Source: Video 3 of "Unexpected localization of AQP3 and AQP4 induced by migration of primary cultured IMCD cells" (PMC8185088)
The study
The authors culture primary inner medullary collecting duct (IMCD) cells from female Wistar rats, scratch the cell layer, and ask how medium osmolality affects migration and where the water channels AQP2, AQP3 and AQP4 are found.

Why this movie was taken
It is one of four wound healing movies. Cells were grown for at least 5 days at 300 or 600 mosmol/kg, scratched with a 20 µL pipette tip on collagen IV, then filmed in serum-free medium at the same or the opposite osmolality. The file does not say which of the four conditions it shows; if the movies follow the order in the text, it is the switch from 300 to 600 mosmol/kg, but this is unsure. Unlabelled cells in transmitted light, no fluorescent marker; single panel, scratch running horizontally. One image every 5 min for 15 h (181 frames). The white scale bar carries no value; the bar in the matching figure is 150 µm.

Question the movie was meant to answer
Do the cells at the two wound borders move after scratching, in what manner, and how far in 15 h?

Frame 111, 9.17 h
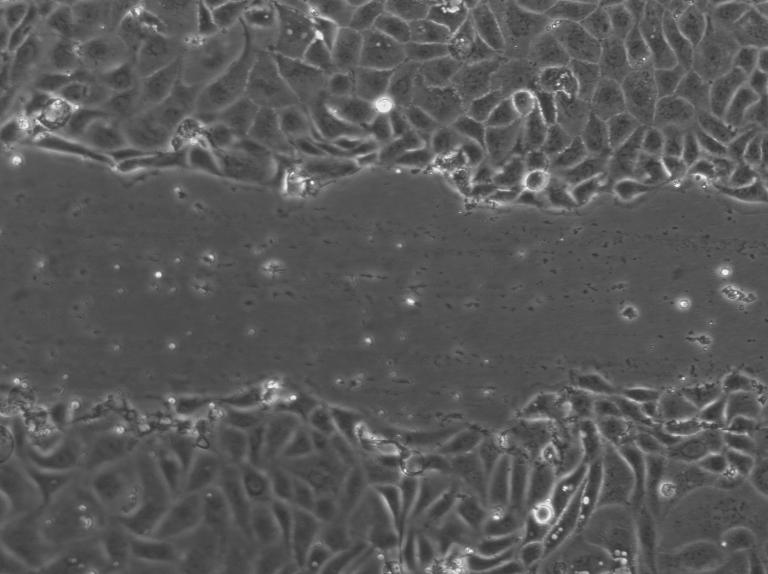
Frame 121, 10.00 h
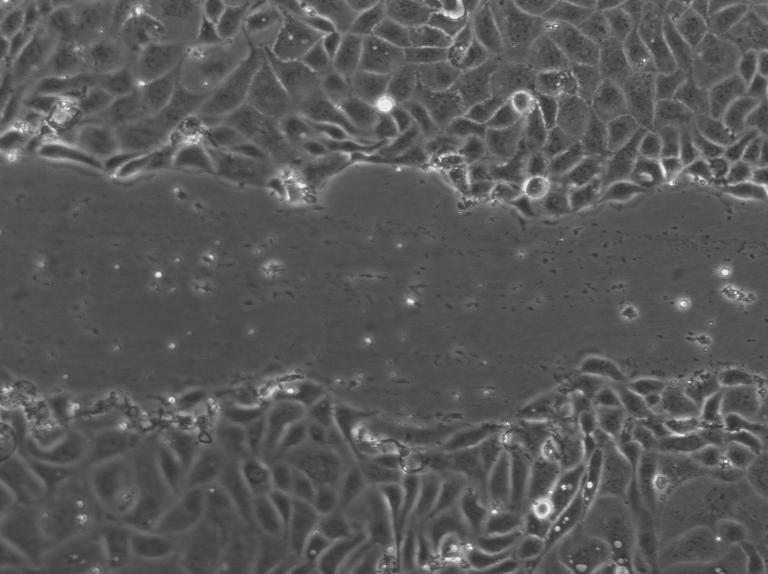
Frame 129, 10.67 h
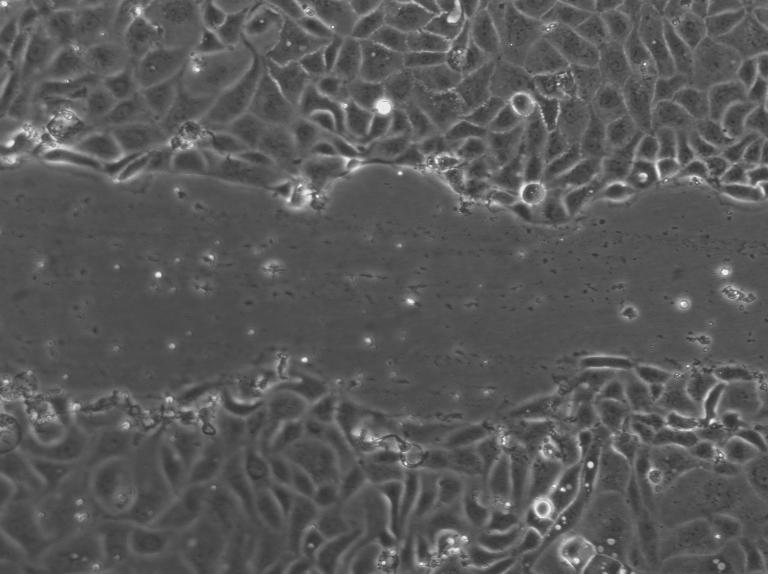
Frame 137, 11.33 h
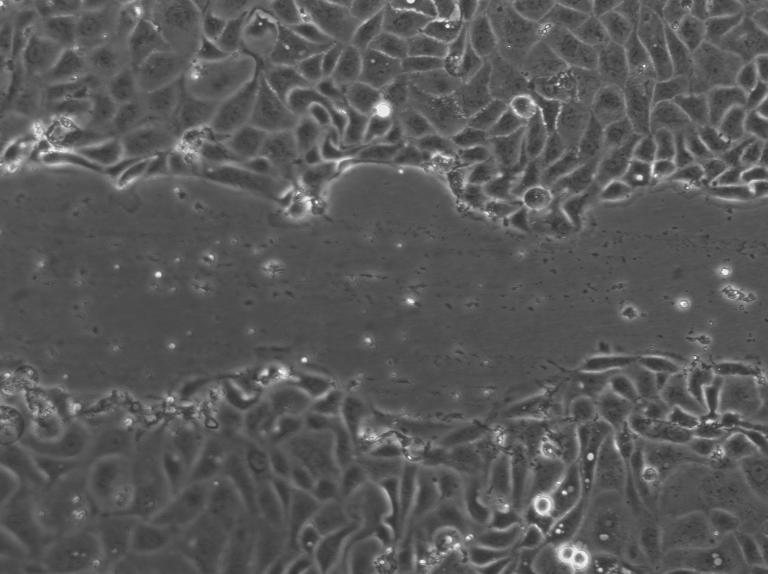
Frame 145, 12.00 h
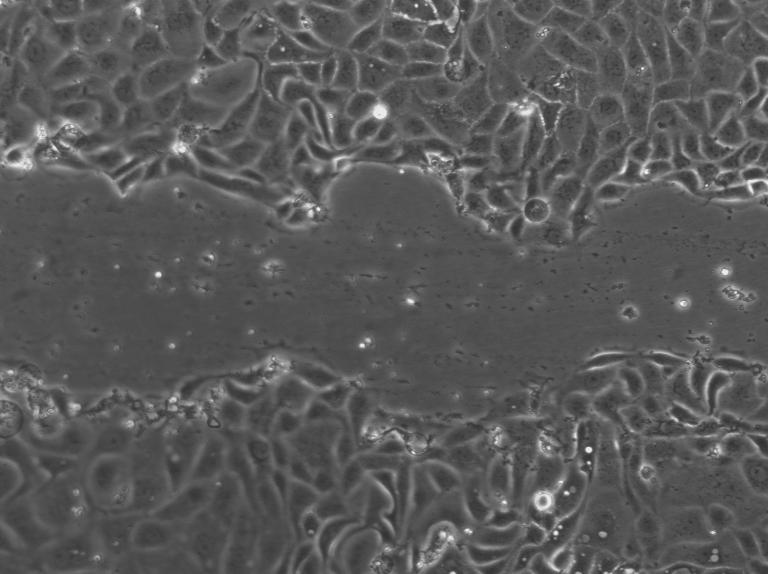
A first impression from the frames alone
A recessed bay stays arrested for about 6 h while both shoulders advance and its side walls become steep. Seen: the arch floor hardly moves from about 8.5-9 h to the end. The flanks advance, so a shallow scallop becomes a deep pocket with near-perpendicular walls and a smooth, thin margin. Established: in other epithelia, a contractile edge around a concave gap usually draws it forward, and recessed stretches often close fast. Inference: the floor cells may be pulled back by the sheet behind, locked parallel to the edge, or facing collagen they cannot grip. Active arrest next to a fast lobe in the same sheet is not explained by osmolality, which both share.

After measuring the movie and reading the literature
A wound-edge bay stalls while its flanks advance
In one kidney-cell scratch wound, a stretch of edge about 75-100 pixels wide stopped about 4-5 h after scratching and stayed almost put for some 10 h while the cells on both sides kept advancing, leaving a steep-walled pocket; the cause was not tested, and ground the cells cannot grip well or an edge held under tension could each explain it.

The cause of this arrest is untested: nothing in the data reports matrix, actin, myosin or force. What is seen is one pocket, in one of four movies.

On the upper wound edge, a stretch roughly 75-100 pixels wide advances with its neighbours for four hours, then stops. Against fixed debris that drifts at most half a pixel, its floor is at y 167 at 4 h and 175 at 14.8 h, while both flanks move about 9 px/h over the last 6.5 h. Part of the floor stays within 8 pixels for 10.7 h. A nearly straight edge becomes a pocket 77 pixels deep with a near-vertical left wall. The first reader saw this correctly but dated it late; arrest begins at 4-5 h. It is not complete: a corner retreats, the walls converge from 126 to 98 px, and a small protrusion appears at the end.

Stalled recesses are clear in one of three other movies and probable in another; none has steep walls, and Video 4's form early beside aggregates.

Two explanations remain close. First, poor grip: the floor halted where an unusually speckle-free patch of dish begins, withdrew from ground it had covered, and was already stopped at 4-8.3 h while cells just behind it still moved forward at 9 px/h. That places the obstacle at the rim and counts against the reader's idea of cells pulled back from behind. But speckle-free ground was crossed elsewhere, and speckle density does not predict speed reliably: shift p = 0.09 here, no support on the lower front or late in Video 4. Smoothness is not proof of missing collagen.

Second, a tensed valley between crawling lobes: cells lie along a smooth margin, and the tissue behind is nearly still at 8.3-11.7 h. However, concave cable-bearing edges on good matrix are reported to advance fastest, curvature does not predict speed consistently here, and the far-left front is equally still at times without a pocket. I put grip at about 45% and tension at about 40%.

The paper reports net closure with straight border lines (Fig 4; text; supplement legends); supplementary images could not be viewed, and Figs 5, 7 and 8 were not opened since their captions describe cells fixed at 4 h. Nearest known work is on concave edges and non-adherent gaps. What is left is a single well-measured stall in a primary cell type, quite possibly with a mundane cause.

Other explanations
(a) Tensed valley between crawling lobes on adequate matrix, about 40%. For: smooth margin, parallel cells, corner retraction; tissue behind nearly still at 8.3-11.7 h (mean vy 1.0 px/h, 30% backward, against 7.0 behind the shoulder and 5.6 behind the lobe). Against: forward flow of 9.0 px/h behind the stopped floor at 4-8.3 h and 2.1 px/h at 11.7-14.75 h, median 0 not negative at 8.3-11.7 h; the far-left region is as still or as often backward at times (0.4 px/h, 33% backward at 4-8.3 h) without a pocket; a concave cable on good matrix should advance fastest; curvature does not predict speed consistently (rho -0.41 to 0.23, 6 tests, one at p=0.048). Cable never imaged. (b) Pinning by granular bodies at both corners, about 10%. For: they are there, and aggregates lie beside Video 4 recesses. Against: the left body advances with its shoulder. (c) Imaging or tracking artefact, <5%: raw kymographs show the stopped edge.

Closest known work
Nearest opened: PMC4510701 (Ravasio 2015, a check, passages): MDCK gaps and a model wound; smooth concave edges carry cables with tangential adhesions, convex edges crawl. Same: smooth concave edge beside crawling lobes. Differs: there concave edges advance FASTEST; here one stalls. PMC4309897 (Vedula 2015, a check, passages): closure over non-adherent gaps depends on size and curvature; it cites Kim et al. on sheets that envelop but never invade non-adherent islands, the nearest match to the grip explanation (Kim paper not found, a check, not opened). PMC12527913 and PMC10482382, passages: curvature selects purse-string or crawling in MDCK; no long arrest in the passages read. PMC4831833 not opened. Left as new: only one instance of a long stall with steep walls in primary collecting duct cells.

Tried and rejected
Drift or splice artefact: rejected. Pull-back by the sheet as the initial cause: disfavoured by forward flow of 9.0 px/h at 4-8.3 h (block matching quantised at 4 px/h). Simple curvature-speed rule: not consistent. Speckle density as a general predictor: fails the shift test, the lower front and Video 4 late. Inherited scratch shape: edge nearly straight at frames 41-61. Onset at 8.5-9 h: too late, arrest starts about 4-5 h. Not run, not possible here: collagen stain, actin/myosin imaging, traction, laser cut.

